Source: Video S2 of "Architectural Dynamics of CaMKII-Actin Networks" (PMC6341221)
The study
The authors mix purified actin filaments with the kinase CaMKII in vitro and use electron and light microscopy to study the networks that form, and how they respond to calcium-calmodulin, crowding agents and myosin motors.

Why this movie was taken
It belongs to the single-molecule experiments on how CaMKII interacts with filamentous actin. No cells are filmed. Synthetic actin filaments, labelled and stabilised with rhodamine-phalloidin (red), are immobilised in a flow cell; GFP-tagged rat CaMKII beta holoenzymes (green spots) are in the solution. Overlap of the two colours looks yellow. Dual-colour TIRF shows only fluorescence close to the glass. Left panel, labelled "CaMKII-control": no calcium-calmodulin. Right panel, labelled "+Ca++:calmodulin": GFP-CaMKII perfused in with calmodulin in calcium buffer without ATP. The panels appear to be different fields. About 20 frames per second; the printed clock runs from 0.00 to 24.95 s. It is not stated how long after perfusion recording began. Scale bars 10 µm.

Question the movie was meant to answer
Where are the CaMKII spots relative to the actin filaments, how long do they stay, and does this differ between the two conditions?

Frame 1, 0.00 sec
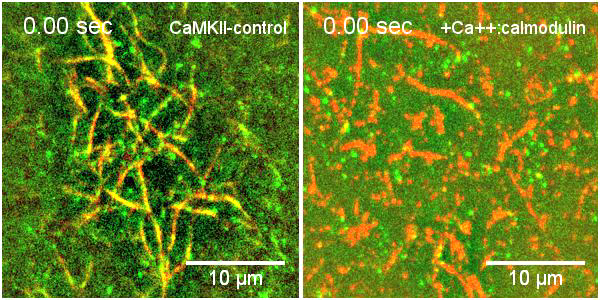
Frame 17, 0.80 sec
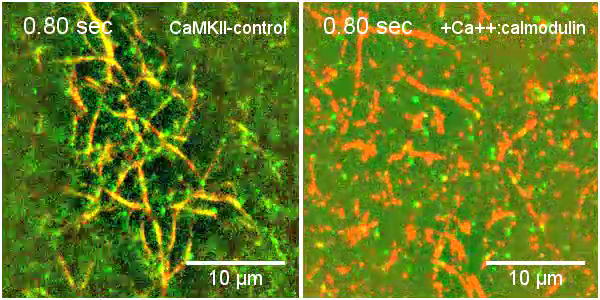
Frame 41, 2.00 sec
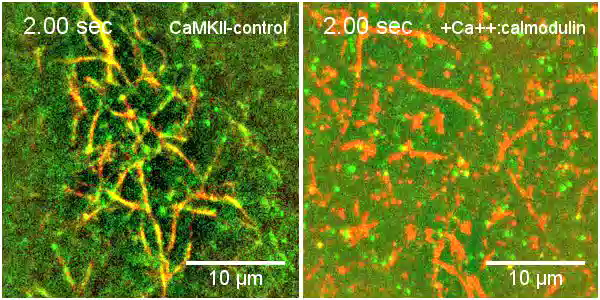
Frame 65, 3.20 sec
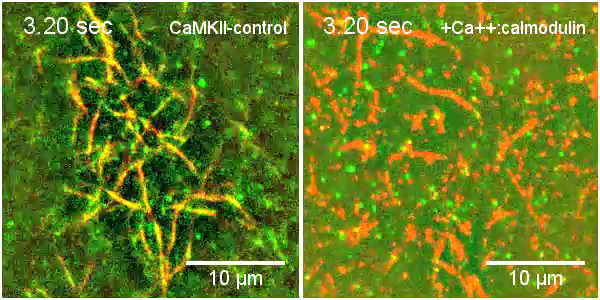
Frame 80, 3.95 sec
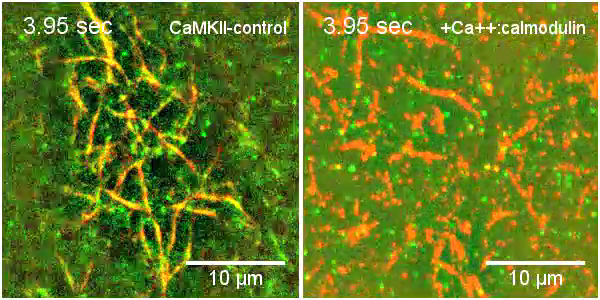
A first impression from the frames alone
One actin site keeps regaining calmodulin-bound CaMKII for about 21 s. Frames and notes: GFP marks this peak from the start, dims and recovers, fades near 16.6 s, returns by 17.35 s and is largely lost after about 21 s, while most long filaments stay bare. Established: a multi-subunit holoenzyme is held more firmly where several binding sites lie close together. Inference: a branch, overlap or short bundle may present enough sites to recapture kinase even when many subunits carry calmodulin. If so, local actin architecture would tune sensitivity to calcium-calmodulin. Overlap with kinase stuck to the glass, or simple clustering of chance events, remains possible.

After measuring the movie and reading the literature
One actin spot holds kinase unusually long
With calcium-calmodulin present, one peak of one actin fragment (1 site in 1 movie) stays lit by the kinase CaMKII for most of 21 seconds, longer than any of 327 comparison windows in the field, but the movie cannot tell whether molecules stay, return, or stick to the glass beneath.

CaMKII is a ring of about a dozen subunits, and several can hold actin at once. Calcium-calmodulin competes with that grip, and in the calmodulin field most actin is only briefly touched by GFP-kinase. The first reader noticed an exception: the peak of a short arched actin fragment that seems to keep regaining kinase.

Three things cannot be tested in this file: whether the spot sits on actin or on the glass beneath, whether the peak is a true junction, and how many molecules are involved. It is also 1 site in 1 field.

The long occupancy is real. The peak is the brightest place in the averaged green image. It is occupied 71% of the time; the best of 134 other actin windows reaches 34% and the best of 193 actin-free windows 25%. The fade near 16.6 s, the return and the loss after 21 s are measurable. Keyframes alone show it, it does not follow the compression cycle, and red at the site is steady.

'Keeps regaining' is less secure. Against it, the number of threshold bouts is within the actin spread, and high linked-track counts could come from one flickering resident. For it, a constant spot injected at 200 other actin points rarely or never dips as low as this one does (4% at D=35, none at 40 or 45), though injections lack shot noise and height changes. An abrupt gain at 11.4 s looks like an arrival. Long retention mixed with losses and arrivals fits best. The fitted position wanders along the arch slightly more than typical injected spots, within their range.

Do junctions matter under calmodulin? My first test said no (p = 0.93). A repeat at three thresholds gave p = 0.28, 0.19 and 0.03 without the hot site, while the same test found the expected excess in the control panel. So a weak junction effect is possible and unproven. The first reader's mechanism is neither supported nor excluded.

The source paper already reports a residual kinase fraction on F-actin under calcium-calmodulin, shows 20-s lines in Fig. 5B, and attributes long binding to trapping at junctions or bundles, and the refractory fraction to compact holoenzymes. Fig. 5Aii appears to show this field with the peak yellow but unmarked. It does not split junctions from cables under calmodulin, nor follow repeat visits to one site; neither did any paper I opened. What remains new is one site's trace. The useful next step is a junction-versus-shaft dwell comparison in the raw calmodulin data.

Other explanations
1) Repeated recapture at a multi-filament site (first reader), about 28%. For: constant resident disfavoured; gain at 11.4 s and recovery after 17 s; one of the detected skeleton junctions, at (407,146), lies beside the spot. Junctions excluding this one tend to be greener than shafts: medians 4.2 vs 3.7, 5.6 vs 3.1 and 6.4 vs 3.5 at three red thresholds, one-sided p = 0.28, 0.19, 0.03, uncorrected (n = 31, 18, 12). Against: that trend depends on threshold, and my first version of the test gave p = 0.93; bout number ordinary; none of the other apparent junctions comes close (next highest local maximum 14.6 vs 41.4).
2) Kinase or aggregate stuck to glass or a defect by the fragment, about 17%. For: the longest linked track in the field is off actin (3.05 s). Against: 8 of the 9 strongest mean-green peaks lie on the actin mask, 9% of the area; off-actin occupancy never exceeds 25%.
3) Chance pile-up or a codec/display artefact, about 5%. Against: window null and keyframe checks.

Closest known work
Nearest: PMC6341221 (opened, the source). Same movie; residual bound fraction under calmodulin and, separately, junction trapping without it. Left as new: only the trace of this one site, with sustained occupancy, gaps and returns under calmodulin.
PMC4968397 (opened in passages): GFP-CaMKII in live cells; heterogeneous actin binding from multiple subunit contacts. Differs: cells, low basal calcium, no defined junctions.
PMC11630639 (opened in passages): calmodulin binds subunits independently, Poisson occupancy, low affinity without ATP, so partly loaded holoenzymes are plausible. Differs: no actin.
PMC9479110, PMC10949937 (search abstracts only): fascin bundles; analogy only.

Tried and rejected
Codec artefact: no phase dependence, and keyframes alone show the spot. First keyframe null wrongly included text and borders; replaced in a check. Misregistration: best shift 0 px on the right panel, under 0.5 px on the left. Red bleed-through: rejected. Separate positions along the arch: wander SD 1.31, 0.98 px exceeds the injected medians (0.76, 0.86) and has x-y correlation 0.78, but x lies within the injected range (max 1.66), so undecided. Constant resident: disfavoured. 'No junction effect', stated in my first draft from a check, is withdrawn: with a positive control that works (control panel, junctions greener than shafts at all three thresholds, p 0.02 or less), the calmodulin panel is weak and inconsistent. The control junction result may partly reflect more actin or bleed-through at crossings. Control-panel occupancy (208 of 1053 windows above 70%) not compared numerically: panels are scaled differently.

